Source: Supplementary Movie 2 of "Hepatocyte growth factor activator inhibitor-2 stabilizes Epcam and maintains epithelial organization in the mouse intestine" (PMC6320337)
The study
The authors made mice in which Spint2, the gene for the epithelial serine protease inhibitor Hai-2, can be deleted on demand by a drug-activated Cre recombinase (CreERT2). They study what this inhibitor does in the intestine, in the animals and in organoids grown from them.

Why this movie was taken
Organoid culture lets the epithelium be watched without stroma, inflammation or gut microbes. Three-dimensional crypt organoids from the small intestine of a Spint2 LoxP/LoxP CreERT2 mouse were grown in Matrigel and treated with 4-hydroxytamoxifen (4-OHT; 1 μM in the paper's organoid experiments), which activates the recombinase to delete Spint2. This is a second mouse, different from the one in Movie 1; Movie 3 is the vehicle control. Single panel, greyscale transmitted light (the paper's related stills are phase contrast), no fluorescent marker. The printed clock runs from 22:00:00 to 48:00:00, read as hours:minutes:seconds and probably counted from 4-OHT addition, though this is not stated. Frame interval and scale are not given.

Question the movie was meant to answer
Does the shape or integrity of the organoids change over time after 4-OHT treatment, and if so, when and how?

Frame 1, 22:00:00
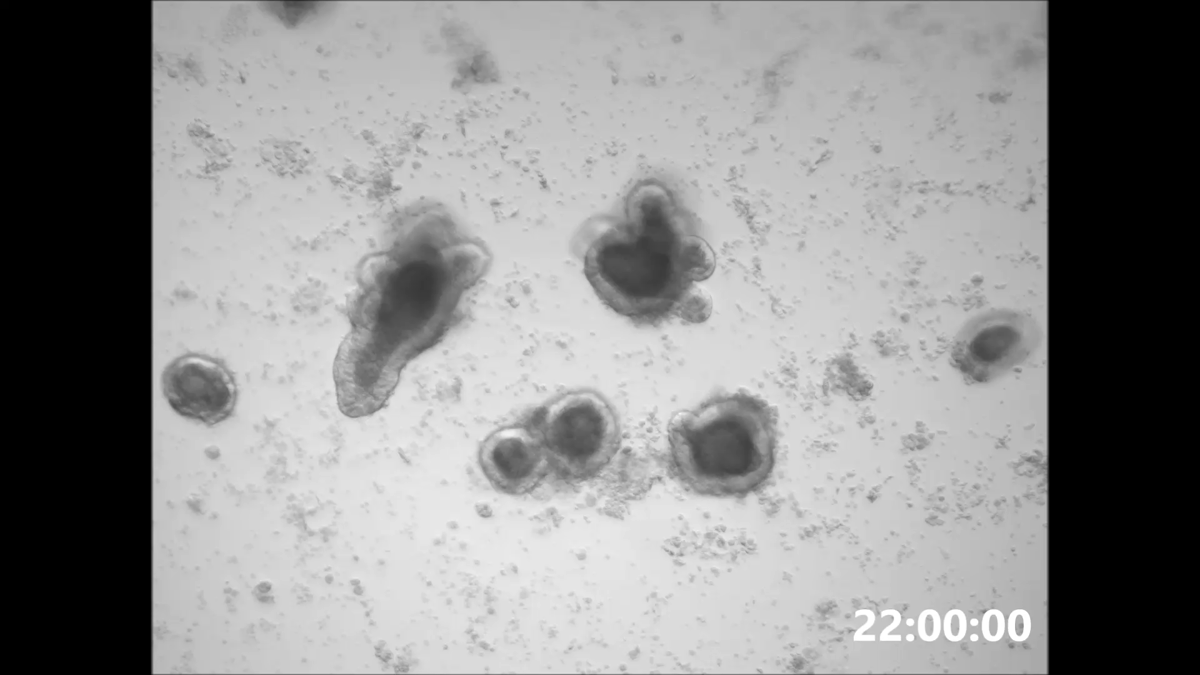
Each organoid is a closed sac of small-intestinal epithelium, one cell layer thick, with its apical side facing an enclosed lumen and its basal side against the Matrigel. In such cultures, stem cells and Paneth cells occupy crypt-like buds, while their progeny differentiate in the villus-like body and are eventually shed into the lumen. The sac keeps its shape only while neighbouring cells stay joined and anchored to the matrix and new cells replace those lost. Hai-2 normally restrains membrane-anchored serine proteases; in other work, matriptase freed from such inhibition cleaves EpCAM and destabilises claudins at cell contacts (PMC7226414). That cannot be the whole route to failure, because mice with cleavage-resistant EpCAM still lose their intestine without Hai-2 (PMC10482385). The experiment asks whether the epithelium itself needs this brake, with no stroma or microbes present.

At 22 h, the organoids still largely hold together. A pale, mostly continuous epithelial wall surrounds each dark lumen, which is probably packed with shed dead cells. The two largest carry buds, one of them with a long crypt-like extension, while the others are rounder, with few or no buds. Some margins are already ragged, which could be early loosening, adhering debris or simply focus. If the clock starts at 4-OHT addition, recombination has probably occurred, but remaining Hai-2 may still be protecting the cells; transmitted light shows neither.

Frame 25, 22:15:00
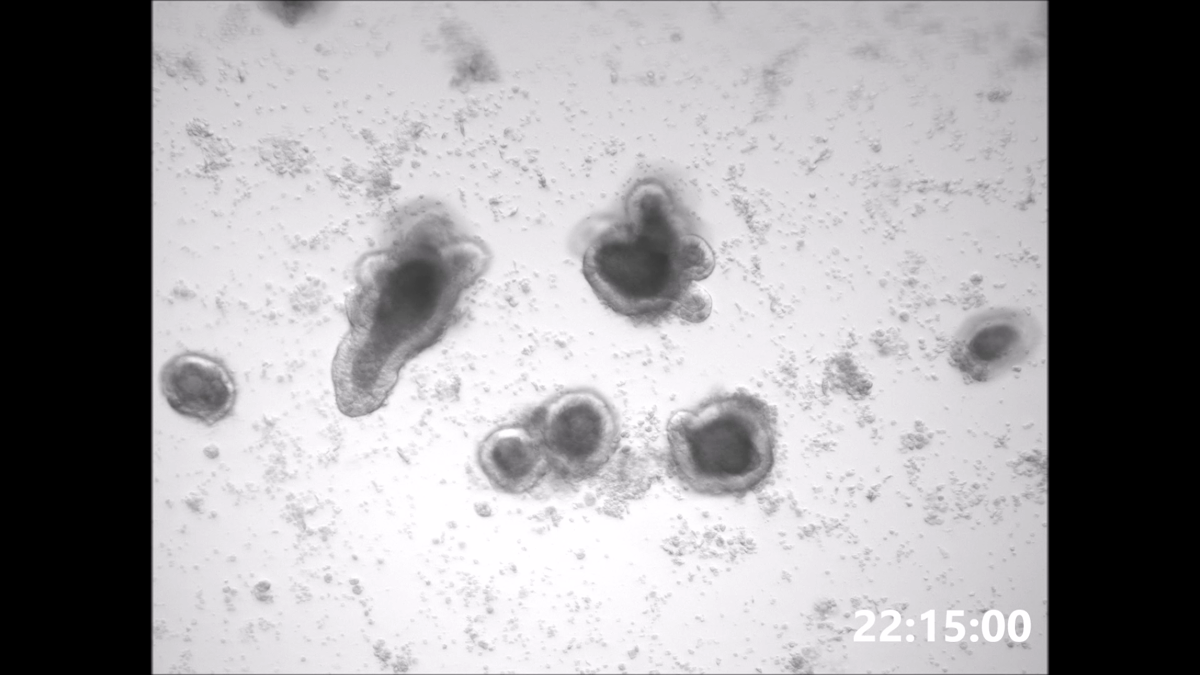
The epithelium holds steady over these 15 minutes. Every organoid keeps its wall, its dark lumen and its buds, including the long crypt-like extension, and no cells visibly leave the sheet. The overall brightening is a change in illumination, so it does not mean the walls are thinning or the lumens clearing.

This stability says that, whatever Hai-2 remains, cell contacts and matrix anchorage are still strong enough to maintain organoid shape. It does not show that the junctions are untouched: proteases could already be cleaving their targets without altering the outline, and a leak of small molecules would be invisible here. Growth and cell replacement are also too slow to show over so short a time. The ragged margins persist in the same places without spreading, which fits adhering debris or stable rough edges better than rapid disintegration, though slow loosening remains possible.

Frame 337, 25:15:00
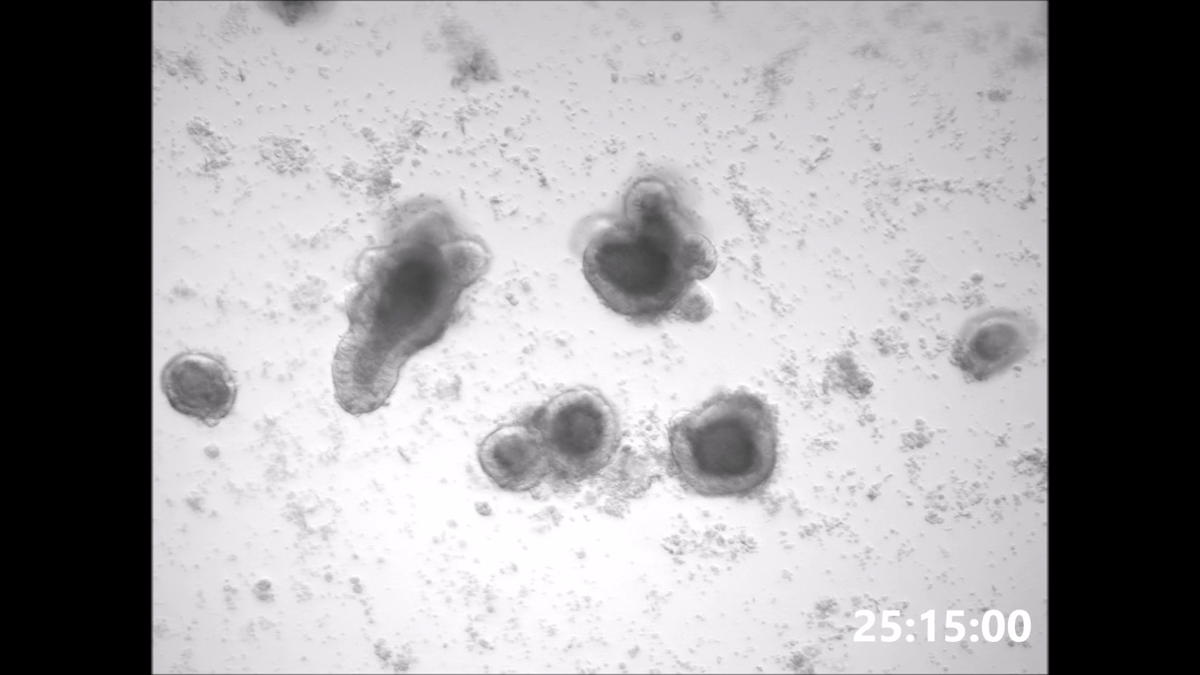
The epithelium is slowly remodelling at a few buds while most of each sac stays closed. The lowest small bud on the upper organoid gradually loses its clear rim and becomes a darker, more compact knob. The rounded organoid with one small bud loses that bud's distinct outline as its shoulder becomes blunter and its upper margin denser. Surrounding debris stays sharp, so a general focus shift is unlikely, though local tilting or sinking is possible.

A bud needs polarised, tightly joined cells to keep its curvature, so these changes could mean that cells there are contracting, rounding or losing polarity, perhaps because protease activity is weakening their contacts. Ordinary bud movement or contraction could look similar. At one pole of the small unbudded organoid near the field edge, a clear blister swells from about 23:15 and persists to 25:15, perhaps a swollen cell or fluid pushing out through a weak point. Several lumens also look paler and less sharply bordered, perhaps because their contents have shifted or the wall has changed shape; rupture is not visible. The long crypt persists, so any loss of integrity is still local.

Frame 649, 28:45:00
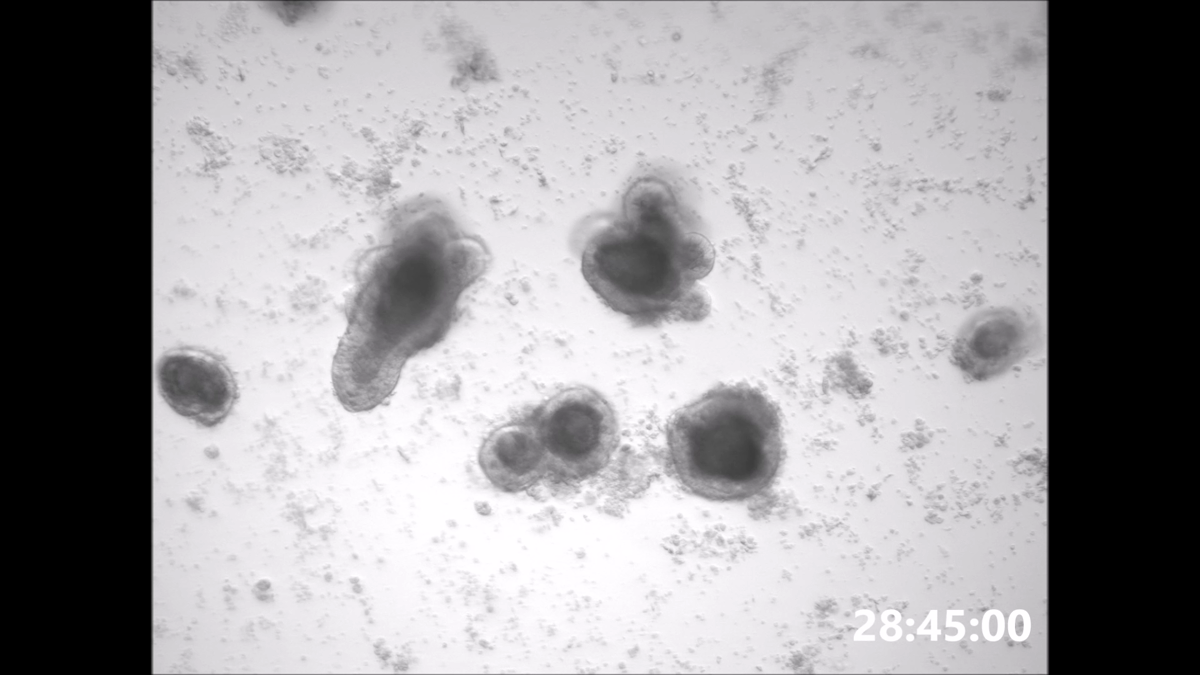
The epithelium is now losing its smooth outer surface in one organoid, while most of its neighbours stay closed. In the rounded organoid that had a blunted bud, the upper margin gradually changes from an even edge into a cobbled fringe of small bumps, as if individual cells are rounding up and bulging on the basal side. From about 26:00 to 27:15 a clump of small rounded bodies also gathers just outside its lower flank, probably cells or fragments leaving the organoid, though material from below the focal plane could contribute. Its outline enlarges by roughly 10–20% and its dark interior becomes denser, which argues against collapse through a large leak. Weaker cell contacts or matrix anchorage after Hai-2 loss could produce the fringe and the clump, but so could dying cells being pushed outward; unmarked cells cannot show which comes first.

The small organoid at the far edge swells by almost a fifth, mostly between 27:00 and 29:00, while its core darkens and fills more of the sac and the blister at its pole disappears. Its wall remains traceable as a thin line, so cells shed into a still-closed lumen could explain this better than a thickening wall. The upper organoid's compact lower bud sits closer to its body, and the notch beside the long crypt begins to fill. The paired organoids and the crypt itself remain intact, so the response is uneven. Lumens that had paled now darken, so the paling did not mean lasting loss of contents.

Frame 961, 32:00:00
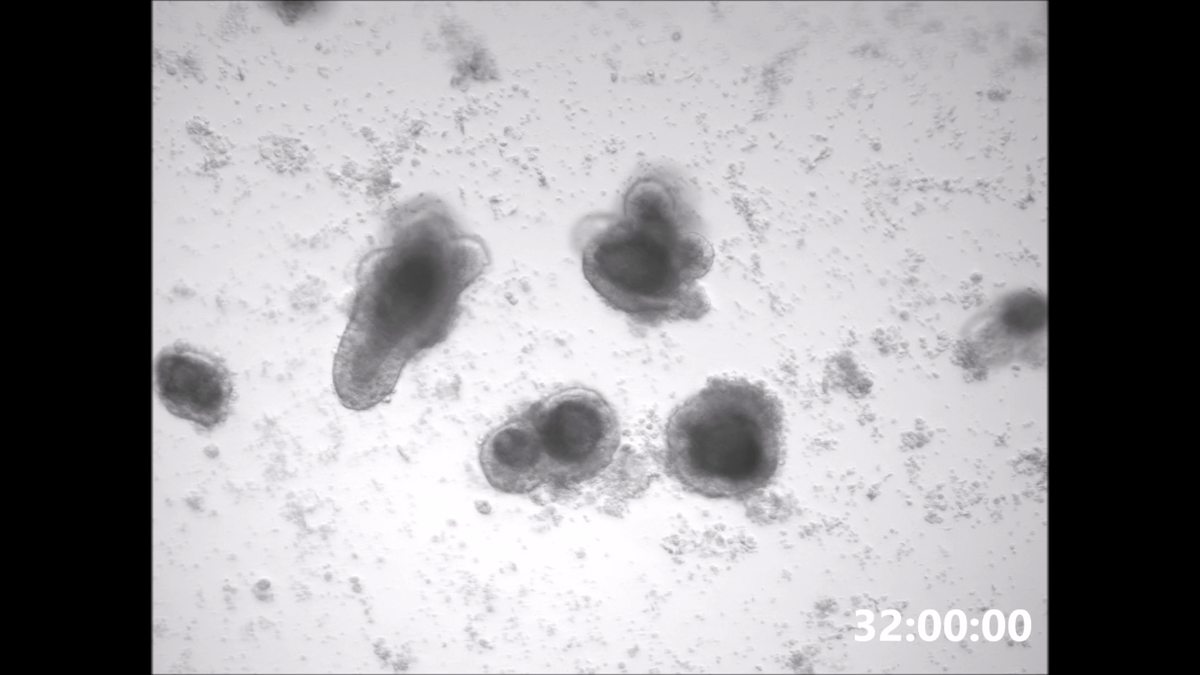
The epithelium now fails abruptly in one organoid and frays more slowly in others. In the small organoid beyond the cobbled one, the dark core darkens and rounds up, with little change in area, then slides about half its own length to one side between about 29:15 and 30:15, leaving a pale, wrinkled sleeve. A slow process ending in a sudden shift suggests that the wall or its matrix anchorage gave way, probably releasing tension or pressure. The core could be expelled lumen contents, with the sleeve as collapsed epithelium, or a contracted cell mass leaving behind a matrix-lined cavity; transmitted light cannot decide, and part of the core leaves the field.

The cobbled fringe spreads gradually down the side of the rounded organoid, and the densest part of its core moves slowly away from the fringe, as if a gentler version of the same displacement were under way. The small organoid at the opposite edge of the field loses its smooth rim too. The upper organoid's lowest bud turns ragged, while the bud above it keeps its outline. Similar changes in separate organoids fit a shared cause, such as unrestrained proteases weakening cell contacts, better than one local accident, though ageing or culture stress could also be shared. The long crypt still holds, although the notch beside it has largely filled in.

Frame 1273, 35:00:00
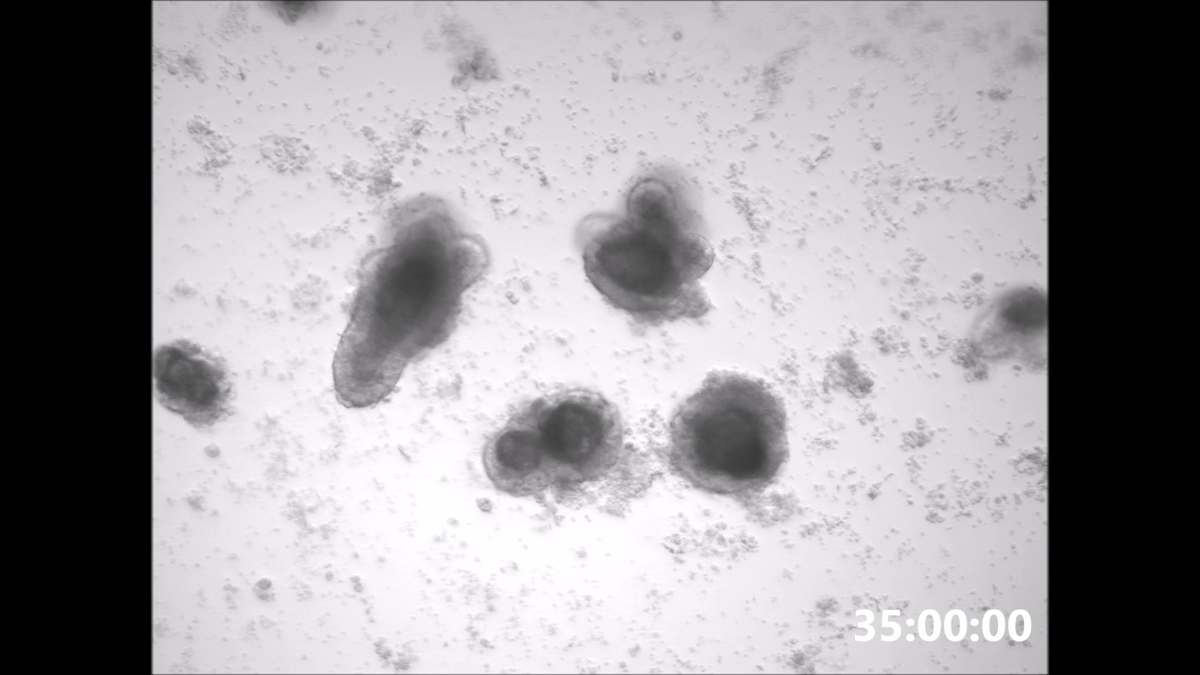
The paired organoid, intact until now, begins to lose its epithelial order. Up to about 33:00 the larger of its two sacs keeps a largely pale wall around a round lumen; from about 33:30 that wall gradually becomes mottled and bumpy along its upper side, and the lumen's edge blurs. The smaller sac keeps more of its smooth rim. Cells there are probably rounding up and losing their columnar alignment, as suggested for the cobbled organoid, but there is no sudden expulsion or collapse, so a weakened sheet can apparently disorganise while its cells still cling together.

In the cobbled neighbour, the bumpy fringe merges into a thicker, denser outer layer and the densest core now lies clearly off-centre, away from the fringe. This fits loosened or dying cells accumulating on one side of the contents, held by the Matrigel; the organoid has stopped enlarging. The small organoid at the opposite edge loses most of its rim, and small rounded bodies flake from its surface. The collapsed organoid's sleeve becomes looser and more crumpled. The long crypt and upper organoid change little. This staggered onset could reflect differences in recombination, remaining Hai-2 or organoid age, none of which is visible here.

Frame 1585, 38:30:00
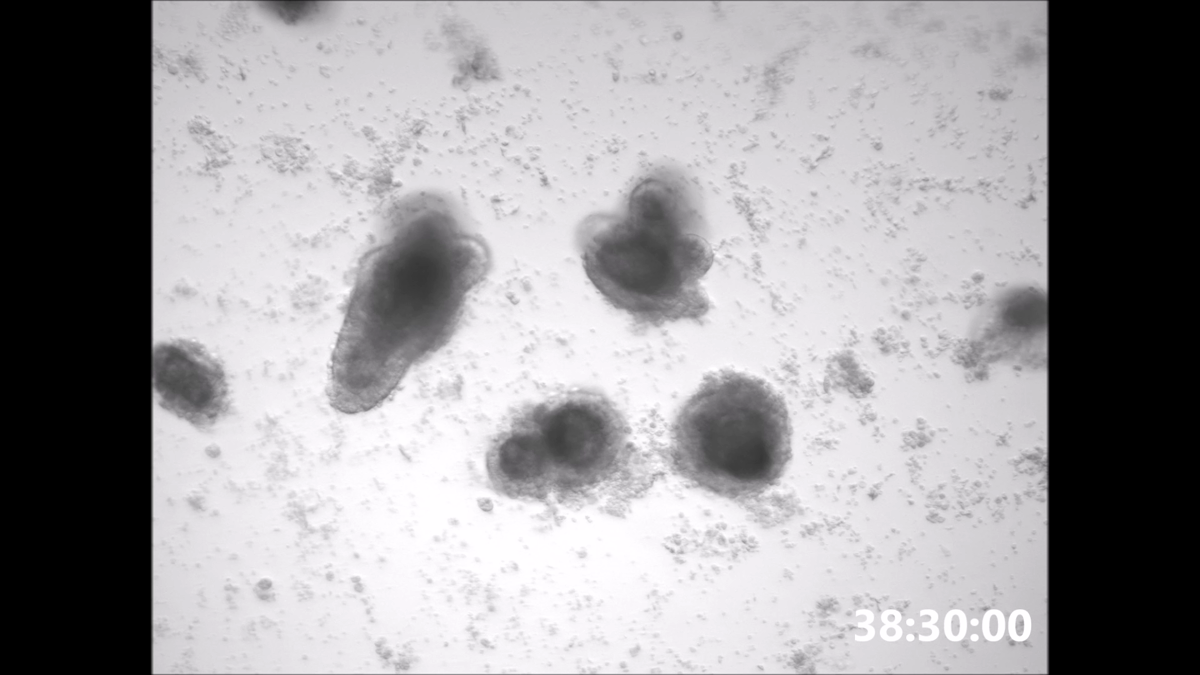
The epithelium keeps disorganising in the organoids already affected, and the change now reaches the smaller sac of the pair. Its rim, still fairly smooth at 35:00, gradually turns granular and merges with the ragged layer around its partner, yet both dark lumens remain in place and darken. The sheet is probably losing cell alignment before the sacs lose their contents. The cobbled organoid stays rough without shrinking or bursting, while its densest core keeps edging toward one pole. The collapsed organoid beyond it barely changes, so its failure shows no recovery.

The organoid with the long crypt behaves differently. Its outline had been nearly constant in area; it now enlarges by about 8%, mostly after 37:30, as the crypt lengthens slightly and the body broadens. From about 38:15 small bumps break the crypt's outer edge near the tip, so the wall is no longer perfectly smooth. Continued growth, lumen swelling or relaxation of a weakened wall could each broaden it, as could slight tilting; surrounding debris stays put, so the whole field did not drift. The upper organoid keeps its main buds, though the top one's rim is less crisp, so resistance still varies between organoids.

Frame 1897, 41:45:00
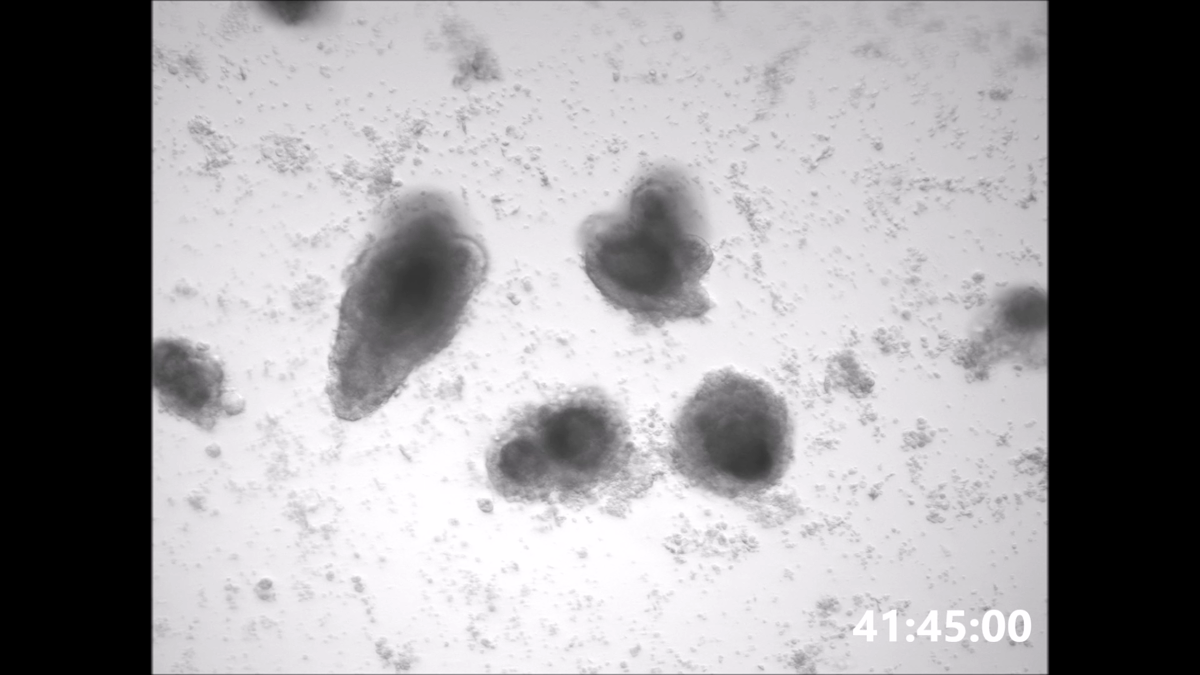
The epithelium of the long crypt, the most resistant until now, is losing its order. Its wall still had a pale band at 38:30, with only small bumps near the tip; from about 39:00 it gradually turns grainy and uneven along the outer flank, and the border between wall and dark interior fades. The organoid enlarges by a further 7% or so, but almost all of that comes before about 40:15. The crypt merges further with the body and its tip tapers slightly. A merely swelling lumen should stretch the wall smoothly, so cells are probably rounding up or losing alignment, which makes healthy growth a weaker explanation for the earlier broadening. The tip and the rounded side bud stay closed.

The upper organoid's top bud also loses its sharp rim, while its body holds. On the small ragged organoid at the field edge, one clear, round bleb appears abruptly between 41:15 and 41:30 and reaches about a third of the organoid's width. It is much larger than the rounded cells beside it, so fluid pushing out through a weak point fits at least as well as a single swollen, dying cell. The paired and cobbled organoids roughen further without bursting, so loss of order still precedes any collapse there.

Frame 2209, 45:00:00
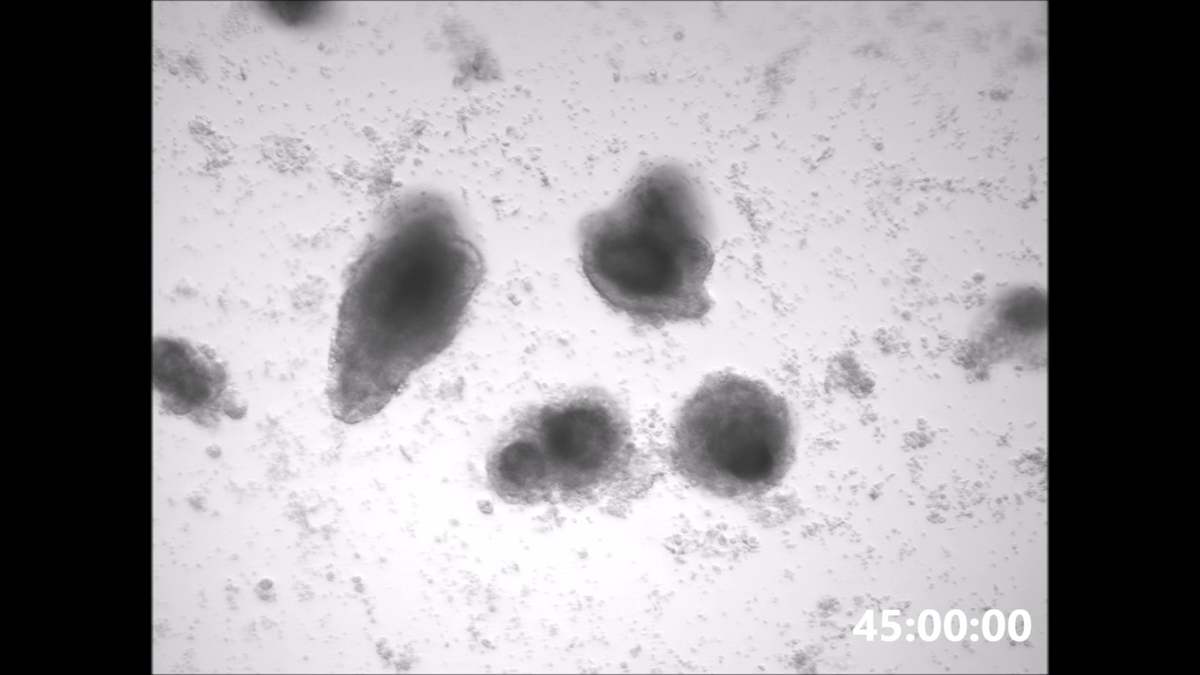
The epithelium of the upper organoid, whose body had held until now, is losing the folds that separate its buds. The top bud gradually loses its own outline and blends into the body, and the small round bud on the flank becomes shallower as the notch below it fills, though its rim can still be followed. The organoid's outline enlarges by about 7% and its dark interior spreads. Bud curvature depends on columnar cells, tight contacts and actomyosin tension, so the cells there have perhaps relaxed or lost alignment, but lumen swelling can also pull buds into the body of an intact organoid, and slight tilting could add to this. The lower wall of the body still shows a clear pale band, so there is no sign that the organoid has burst.

The former long crypt changes little in size but stays grainy, and its side bud becomes shallower. On the small edge organoid, the clear bleb keeps its size and place but turns greyer, as if its wall or contents were becoming denser; a lasting blister fits better than either brief swelling or a steadily growing outflow. The paired and cobbled organoids stay rough, and the cobbled one's off-centre core has almost stopped moving. Decline is slow here, with no recovery of smooth walls.

